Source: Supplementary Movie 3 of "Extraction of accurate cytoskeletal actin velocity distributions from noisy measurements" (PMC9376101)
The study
The authors label actin filaments in living cultured cells so sparsely that single fluorescent spots can be followed, track the spots, and use a statistical method that accounts for localization error to estimate how fast filaments really move in different parts of the cell. Most of the work uses human foreskin fibroblasts.

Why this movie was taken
It extends the measurement to a second cell type, a human umbilical vein endothelial cell (HUVEC) plated on glass. No drug treatment is mentioned. The cell carries a low dose of SiR-actin, a far-red probe that becomes much brighter when bound to filamentous actin, so bright spots mark labelled filaments. Imaging in the study is by TIRF, which lights only about the lowest 200 nm of the cell, next to the coverslip. Single greyscale panel, one frame every 2 s for 3 min 16 s; clock in min:s. Scale bar 10 µm.

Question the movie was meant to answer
How are the labelled actin spots arranged in this cell type, and how, if at all, do they move over time in different regions of the cell?

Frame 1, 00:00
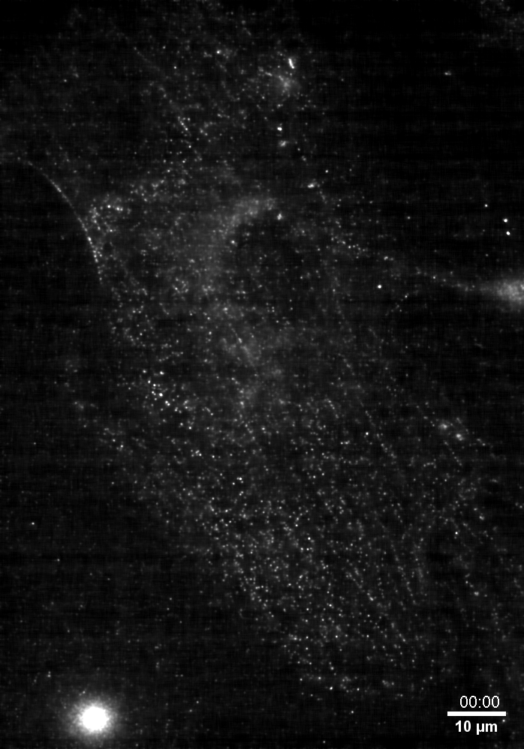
This HUVEC is spread on glass, and its basal actin network is what the movie samples. Endothelial cells normally carry contractile stress fibres anchored at focal adhesions, a thin cortical meshwork, and a protrusive edge. At that edge, new filaments assemble against the membrane and are pushed and pulled inward as retrograde flow, while myosin II tensions the bundles behind. SiR-actin at low dose marks only a few sites on this network, so each spot is a tracer: its displacement reports filament transport, while its disappearance could mean filament disassembly, probe unbinding, bleaching or departure from the TIRF layer.

At the start, the cell is well spread and elongated, with labelled filaments scattered across its base and most crowded in the broad lobe away from the nucleus. Some spots line up in rows along the cell's long axis, probably sparsely labelled stress fibres. Others string along a smooth concave edge, as expected of a tensed peripheral actin cable between adhesions. A dim oval with fewer spots is probably beneath the nucleus, flanked by a diffuse perinuclear haze of uncertain origin, perhaps unresolved actin or out-of-focus probe. A single frame cannot show motion; the test is whether spots in the lobe, rows and edge move differently.

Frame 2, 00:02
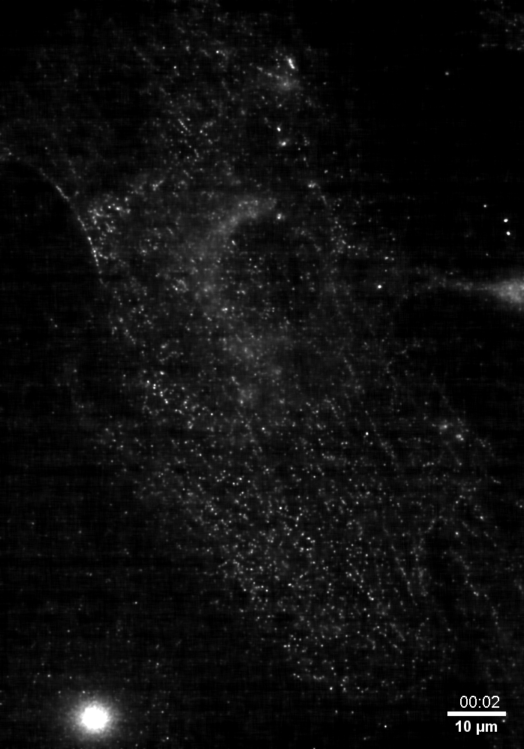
The actin network holds its overall arrangement over these 2 s, while the labelling of individual sites changes. In the cluster of bright spots beside the cell's flank, most filaments keep their positions relative to one another to within a few tenths of a micrometre, so they are probably built into a stable, adhesion-coupled network. One bright neighbour fades without an obvious shift, and many dimmer spots across the base appear or vanish, including along the tapering process at the cell's side, perhaps part of a neighbouring cell. Probe binding and release, short-lived filaments or noise could each cause this, so it is not evidence of flow.

The concave peripheral cable stays in place, as expected of an anchored, tensed bundle. Retrograde flow in other spread cells typically runs at nanometres to tens of nanometres per second, which would move a filament less than about a pixel here. The lack of visible drift therefore cannot rule out slow transport.

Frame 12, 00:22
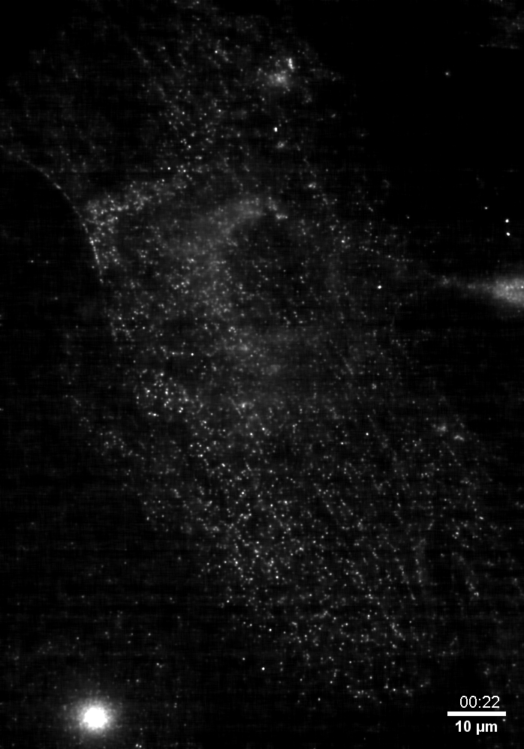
The cell keeps its basal actin architecture over these 20 s while the set of labelled filaments within it is substantially replaced. The concave peripheral cable stays in place although several of its bright sites dim, consistent with an anchored bundle whose labelled sites turn over. The crowded patch on the flank also persists, but its spot pattern is largely different, so my earlier suggestion of a stable, adhesion-coupled network was too strong: the region lasts, its individual tracers may not. Probe exchange, filament turnover or small movements in depth could each cause this.

A short row of labelled sites, roughly 5 µm long and lying across the cell's long axis, becomes clear between the nucleus and the flank patch by about 00:14 and is still partly there at 00:22. It is probably a transverse bundle newly sampled by probe rather than newly built.

The actin-rich swelling of the side process is the exception to this stillness: its inner boundary moves about 0.5 µm toward the cell, so the process may be shortening. Elsewhere no coherent transport emerges by eye. Several isolated spots stay within about 0.2 µm, so drift is small but could still mask very slow flow.

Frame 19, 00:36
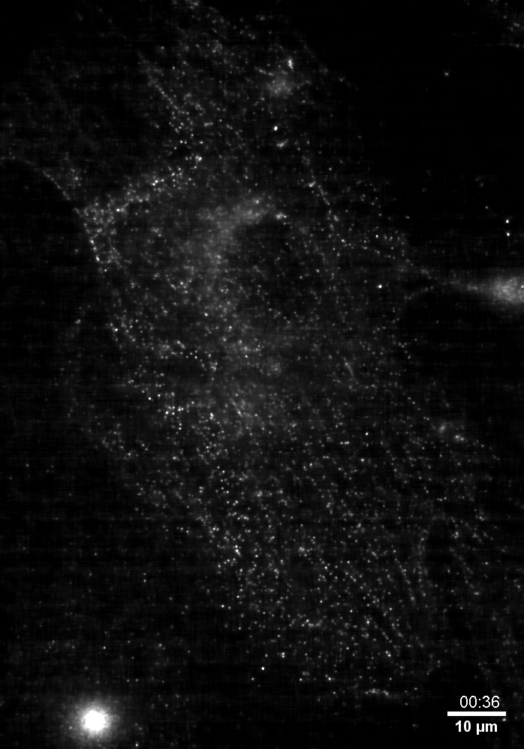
The basal actin network keeps its architecture over these 14 s while different filaments within it become sampled, and the new labelling makes parts of that architecture clearer. A beaded row along the cell's long axis, on the far side of the nucleus from the concave cable, becomes distinct by 00:34 and remains at 00:36. Another longitudinal row sharpens toward the narrower end of the cell. Both are probably existing tensed bundles being newly labelled, because separated sites along a line appear without an obvious front of growth.

The concave cable stays put as its labelling goes from a nearly continuous bright segment to separate spots. The transverse row also remains in place, whereas the crowded flank patch thins to fewer bright sites, so local filament turnover, probe loss or a change in depth are all possible there.

The side process's swelling moves a further 0.5 µm or so toward the cell, which strengthens the case that the process is shortening. Neither the lobe nor the bundles show consistent directed transport by eye; this limits fast, sustained flow but leaves slow retrograde flow untested.

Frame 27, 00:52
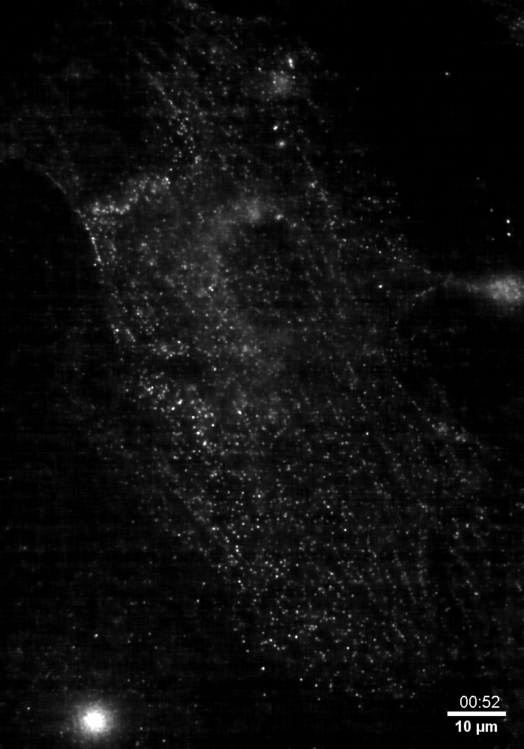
The basal network keeps its layout over these 16 s, and two sites that had lost label regain it in place, which suggests that label loss alone need not mean structural loss. The concave peripheral cable, reduced to separate spots at 00:36, is already a nearly continuous line at 00:38, breaks up briefly around 00:42 and is continuous again by 00:46, along the same path. The crowded flank patch refills with bright filaments from 00:38 and remains dense at 00:52. Probe rebinding to an enduring bundle explains the cable most simply; in the patch, new filament assembly or closer contact with the coverslip could also contribute.

Elsewhere, labelling is briefer. A short oblique row beside the nucleus is distinct around 00:38–00:42 and then fades, while a bright streak at the lobe's outer margin is gone by 00:42. The latter could be a small edge structure disassembling or lifting out of the TIRF layer, and no inward movement accompanies its loss.

The side process is what moves: its swelling comes another 0.6 µm toward the cell, about 1.5 µm since the start, as expected of a retracting tail. The rows and lobe still show no coherent transport by eye, so slow flow still has to be tested by tracking spots that persist across frames.

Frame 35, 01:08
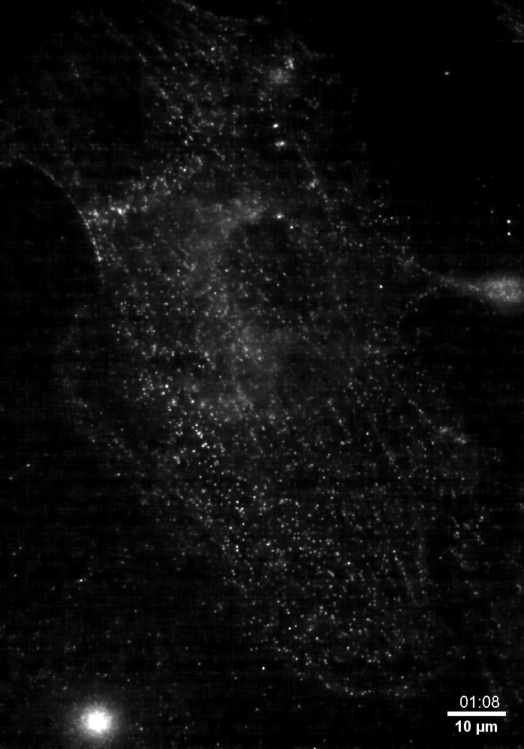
The basal actin network keeps its framework over these 16 s while shifting labelling reveals more of its connections. An oblique row running inward from the concave cable is dense near the cable at 00:52. By about 01:00–01:02 it can be followed to the longitudinal rows in the narrower end, roughly 20 µm in all, and at 01:08 it is a looser string of spots. This is probably a bundle linking the cable to those fibres, although a contact with an overlapping neighbour is possible. Probe exchange explains the change more simply than assembly, because separate sites fill in along the same line.

A faint curved margin outside the crowded flank patch is clearer by 01:08, so a thin lamella probably extends beyond the patch; it may have advanced by a fraction of a micrometre. The patch keeps a core of bright filaments in nearly the same place while their neighbours turn over, so some of its sites may be anchored after all.

The cell's shape changes at two other places. The side process's swelling moves about 0.7 µm closer, and the concave margin of the narrower end, marked by a beaded line of actin, draws inward by roughly 0.4 µm. Both fit local retraction under tension. I see no coherent flow in the lobe.

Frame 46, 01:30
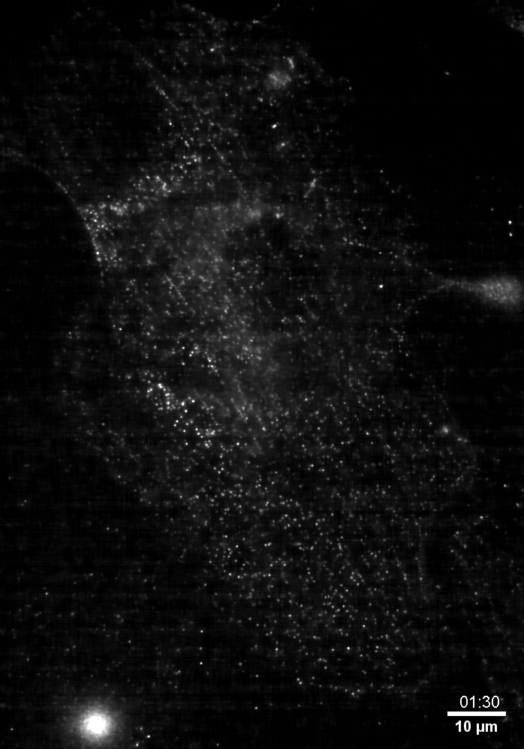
The basal network keeps its framework over these 22 s, and new labelling extends the map of bundles. From about 01:20 a string of sites runs from beside the nucleus toward the narrow process on the cell's side and is still traceable at 01:30. It is probably a tensed bundle converging on that process. A second line curves into the neck from the other side, so both of the cell's concave edges meet there; this makes it likely that the process belongs to this cell, though contact with a neighbour is possible.

The process keeps shortening. Its swelling moves about 0.6 µm toward the cell, and a short filament-like streak in the neck is gone by 01:30, so its actin or probe turns over as the whole structure comes in. The concave margin of the narrower end also draws inward by about 0.5 µm.

The flank patch brightens on its upper side by 01:16, and a small cluster there stays nearly in place through 01:30, strengthening the case for some anchored sites. The lobe shows no coherent flow by eye. Isolated spots elsewhere hold their places to within about 0.2 µm, so the edge movements are not drift.

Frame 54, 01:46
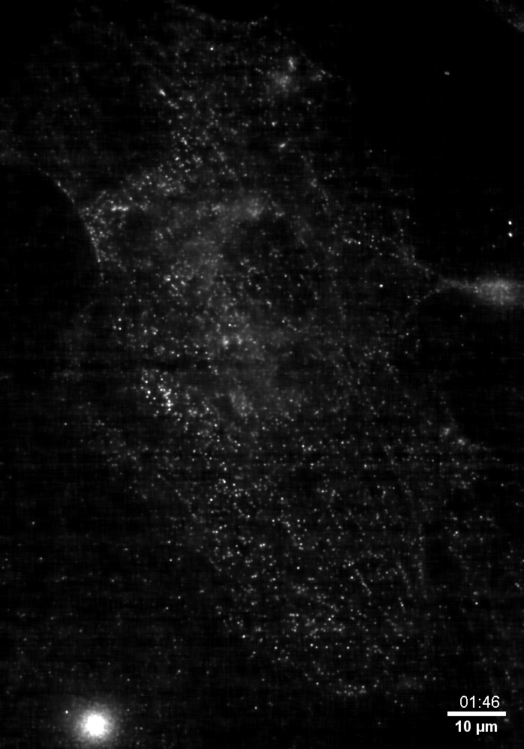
The cell's basal network keeps its framework over these 16 s while relabelling brings different bundles into view. Around 01:36–01:40, oblique streaks beside the nucleus and parallel rows in the far side of the lobe become clearer, but the perinuclear ones largely fade by 01:46. Their brief, in-place appearance fits tensed fibres sampled by exchanging probe better than fibres built and dismantled, though small depth changes could contribute.

The side process's swelling pulls clear of the edge of the field: by 01:46 its rounded outer end is visible and nothing in the TIRF layer continues beyond it. Its inner boundary advances by only about 0.3 µm, a slower spell. A free, rounded end fits a tail that has let go of the glass. Labelled lines still curve into its neck from both sides, as expected of tensed peripheral arcs meeting there, which supports the process belonging to this cell.

The flank patch loses many bright sites toward the lobe but keeps a compact core close to its earlier position, so anchoring or retention probably differs within the patch. I see no coherent flow in the lobe.

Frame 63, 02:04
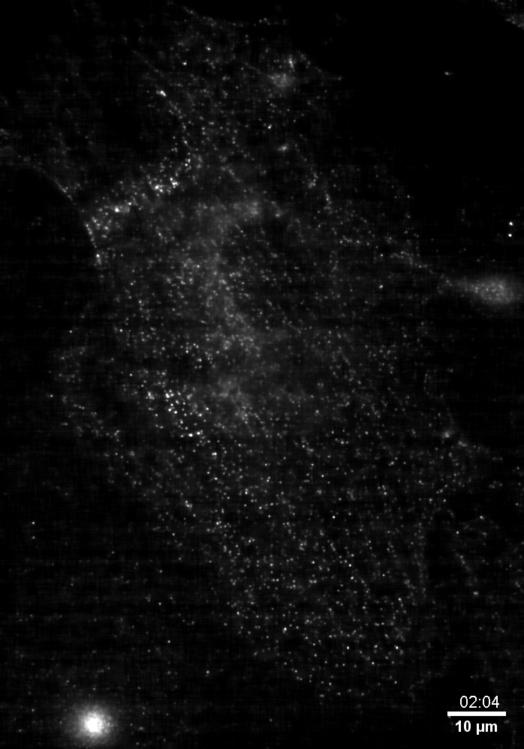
The basal network keeps its framework over these 18 s while another set of its filaments becomes visible. A thin, nearly straight line on the nuclear side of the flank patch sharpens by about 01:56, is still traceable at 02:02 and has largely faded by 02:04. It is probably a tensed bundle along the cell's long axis, briefly sampled by probe or pressed into the TIRF layer, as it neither visibly grows nor slides.

The flank patch's bright labelling spreads toward the lobe as its compact core breaks up, by spots being replaced rather than a group visibly moving. This weakens my earlier case for an anchored core: the region may favour labelled filaments without holding each one. The oblique row beside the concave cable is dense again at 02:04, consistent with recurrent labelling of a lasting bundle.

The side process comes in by another 0.3 µm or so while labelled sites in its neck turn over, and the concave margin of the narrower end draws inward by a similar amount. Both edges are still retracting, though slowly. The lobe shows no coherent flow by eye.

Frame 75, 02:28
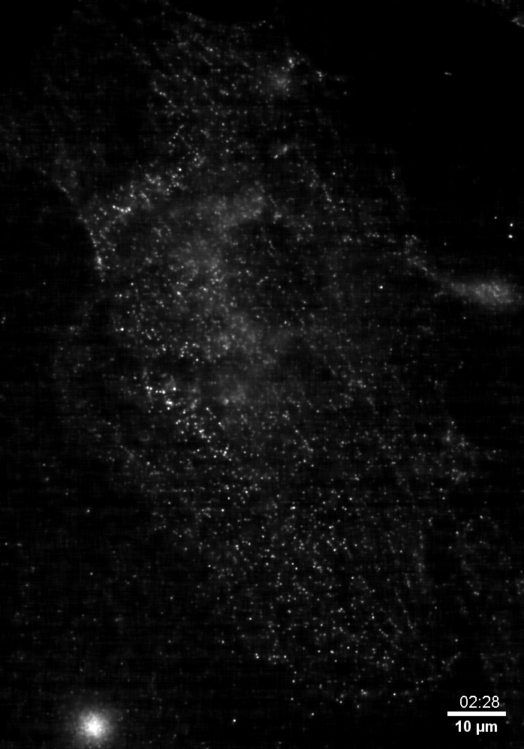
The basal network keeps its framework over these 24 s while labelled sites on it turn over, and one long-lived site gives a local rate of transport. A bright spot between the concave cable and the flank patch, already present at 01:46, brightens by about 02:12. From 02:04 to 02:28 it creeps roughly 0.2 µm toward the cell's interior, or about 8 nm/s, while isolated reference spots move less. If it is one filament or cluster, the basal actin there flows slowly inward; rebinding along a bundle could look the same.

The side process's swelling moves inward faster again, by about 1 µm, and labelling along the upper arc into its neck becomes clearer, as expected if the tail is being pulled in. The margin of the narrower end recedes by roughly 0.5 µm.

Spots along the lobe's outer margin join into a beaded arc from about 02:16, probably edge-parallel actin newly sampled by probe; the margin does not clearly advance. Faint longitudinal lines beside the nucleus sharpen around 02:16 and fade by 02:28, while the flank patch dims and then refills in place by 02:24, as in earlier cycles. The lobe still shows no coherent flow by eye.

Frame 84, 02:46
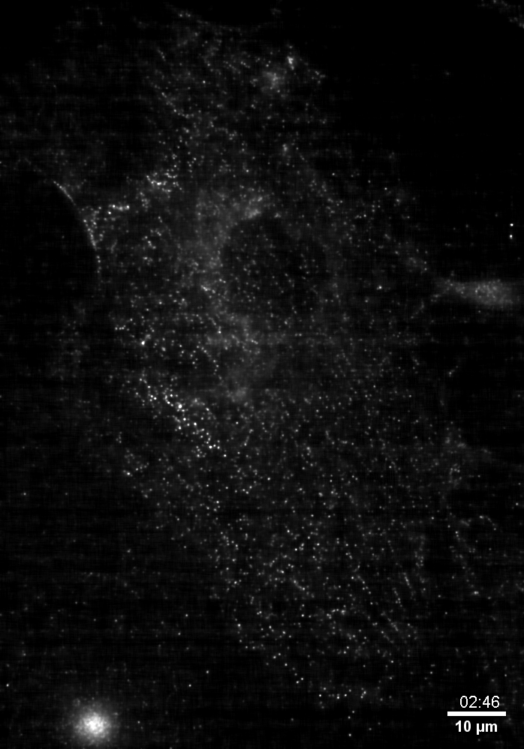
The basal network keeps its framework over these 18 s while its labelled sites turn over, and one tracer persists long enough to measure. The bright spot between the concave cable and flank patch continues to creep inward until about 02:42, for an average near 10 nm/s since 01:48. It then dims, and a fainter spot remains within about 0.2 µm at 02:46. This fits slow inward transport of a long-lived filament cluster. The brighter spot about 4 µm away at 02:46 is therefore a newly labelled site rather than the same filament transported.

The concave cable refills along its old path into a nearly continuous line by 02:46, while the adjoining oblique row thins to short clusters. Tension and anchorage probably keep both bundles in place as probe exchanges. In the flank patch, several sites merge into a short bright streak by 02:44 and separate into spots by 02:46, without visible directed movement.

The side process's swelling comes in by another 0.5 µm. Short parallel rows reappear on the lobe's far side, probably longitudinal bundles sampled again. The lobe shows no coherent flow by eye.

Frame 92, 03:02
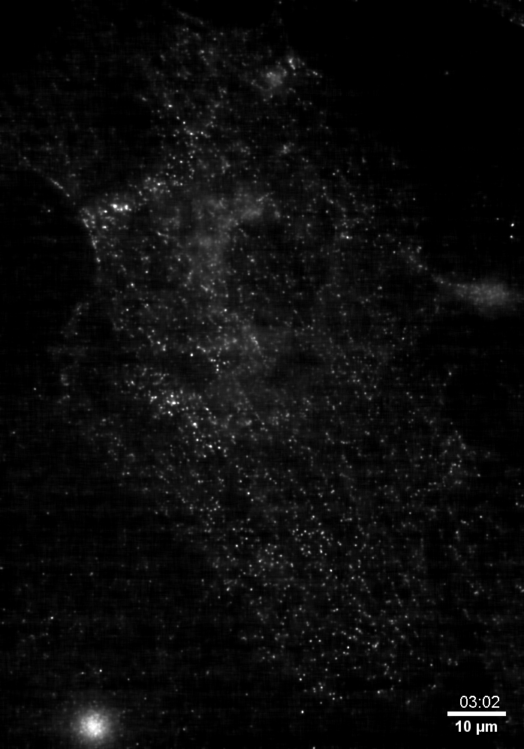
The basal network still exchanges labelled sites within a lasting framework, and the oblique row running inward from the concave cable now gives a local limit on transport. A bright segment about 2 µm long in that row, already present at 02:46, intensifies by 02:56 and stays within roughly 0.5 µm through 03:02. If the same filaments are labelled throughout, they move no faster than about 30 nm/s, as expected of an anchored, tensed bundle; rebinding along it could look the same.

The concave cable dims but keeps its path. The flank patch is densest around 02:48–02:52, then thins to a compact bright group by 03:02, probably through probe exchange, filament turnover or changing membrane contact.

In the lobe, the parallel rows and edge arc lose label without moving inward by eye. A line of spots marks the upper arc in the side process's neck at 03:02, supporting a lasting bundle there, while the swelling barely advances. I see no coherent flow in the lobe, though slow flow remains possible.

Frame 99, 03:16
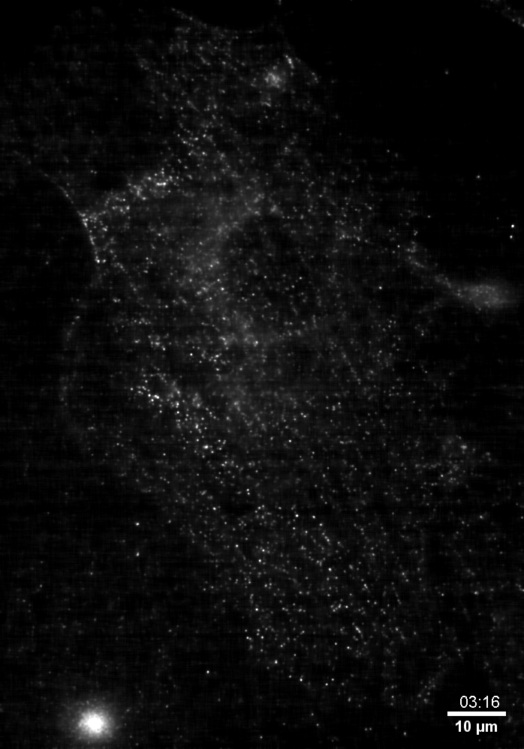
The basal network ends the movie with most of the layout it had at the start, while labelled sites within it are still being exchanged. The bright segment of the oblique row stays within about 0.7 µm until 03:12, dimming from 03:08. If the same filaments were labelled since 02:46, this keeps the limit near 30 nm/s. By 03:14–03:16 that segment has dimmed further and the row's inner end is brighter, probably because other sites on the same bundle were labelled, since the bright segment does not slide inward.

The concave cable refills along its old path, and a bright site at its lower end, already there at 03:04, holds within about 0.2 µm to the end, as expected of an anchored bundle. The flank patch changes its spot pattern repeatedly without moving as a group, and the upper arc in the side process's neck loses its line of spots.

The cell's edges have not all held. The side process's swelling ends 5–6 µm closer to the cell, including about 0.5 µm in this interval, and the margin of the narrower end lies about 3 µm inside its early position. Inner bundles keep their places longer than most tracers remain visible. The lobe shows no coherent flow by eye, so flow there must be very slow or hidden by turnover.

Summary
This HUVEC keeps most of its basal actin framework while the labelled sites on it turn over within seconds to tens of seconds. The concave peripheral cable, the oblique row running inward from it and the crowded flank patch keep their positions from 00:00 to 03:16. Isolated spots away from the moving edges stay within about 0.2 µm, so drift is negligible. Anchorage and myosin tension probably hold the bundles in place as probe exchanges, filaments turn over or membrane contact changes.

Two edges do move. The side process's actin-rich swelling runs off the field at 00:00, shows its rounded outer end by 01:46, and ends with its inner boundary 5–6 µm closer to the cell (about 30 nm/s), while its neck shortens and the cell's concave margin beside it moves outward by several micrometres. The concave margin of the narrower end recedes by about 3 µm between 00:22 and 03:16, or 15–20 nm/s. Both are probably retractions.

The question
The movie answers in part. Labelled filaments are scattered through the broad lobe, aligned in longitudinal and oblique rows, strung along concave edges and clustered at the flank. No flow is obvious by eye, but averaging spot displacements over the whole movie shows slow movement that differs between regions. Spots in the lobe move inward from its flank and tip at about 2–3 nm/s, rows on the far side of the nucleus slide toward the narrower end at about 5 nm/s, and spots in the perinuclear region show almost none. One bright spot between cable and flank patch creeps inward at about 10 nm/s from 01:48 to 02:42. These are averages with errors near 0.5–1 nm/s, and turnover may bias them. They fall within lamellum flow reported in other spread cells, about 1–40 nm/s (PMC2535565), and the fibroblast movie of the same study gives up to about 9 nm/s when measured the same way. Spot patterns last longest in the concave cable and shortest at the lobe's margin and in the flank patch.

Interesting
1. The side process's swelling moves inward at about 30 nm/s, with slower and faster spells. Its rounded, free outer end fits a tail that has lost adhesion; an actin-rich bulge moving along a process is still possible. I am confident of the movement, less of the cause or owner, although both of this cell's edges run into its neck. A membrane marker with paxillin, in a wider field and with blebbistatin, would separate these.

2. The margin of the narrower end retracts steadily, with a beaded line of actin along it, and a hazy actin cluster near it shifts by about 1.5–2 µm. I am confident of the margin's retraction, moderately of the cluster's. Contraction of an arc between adhesions could cause it; a membrane label with laser cutting of the arc would test this.

3. The flank patch and oblique row are repeatedly relabelled in place. The number of detectable sites falls by about a quarter in the lobe but not in the patch, so the patch may be rich in filaments, adhesions or close membrane contact. I am fairly sure of the recurrence, unsure of the reason. Imaging paxillin, a TIRF membrane marker and a covalently tagged actin would distinguish them.

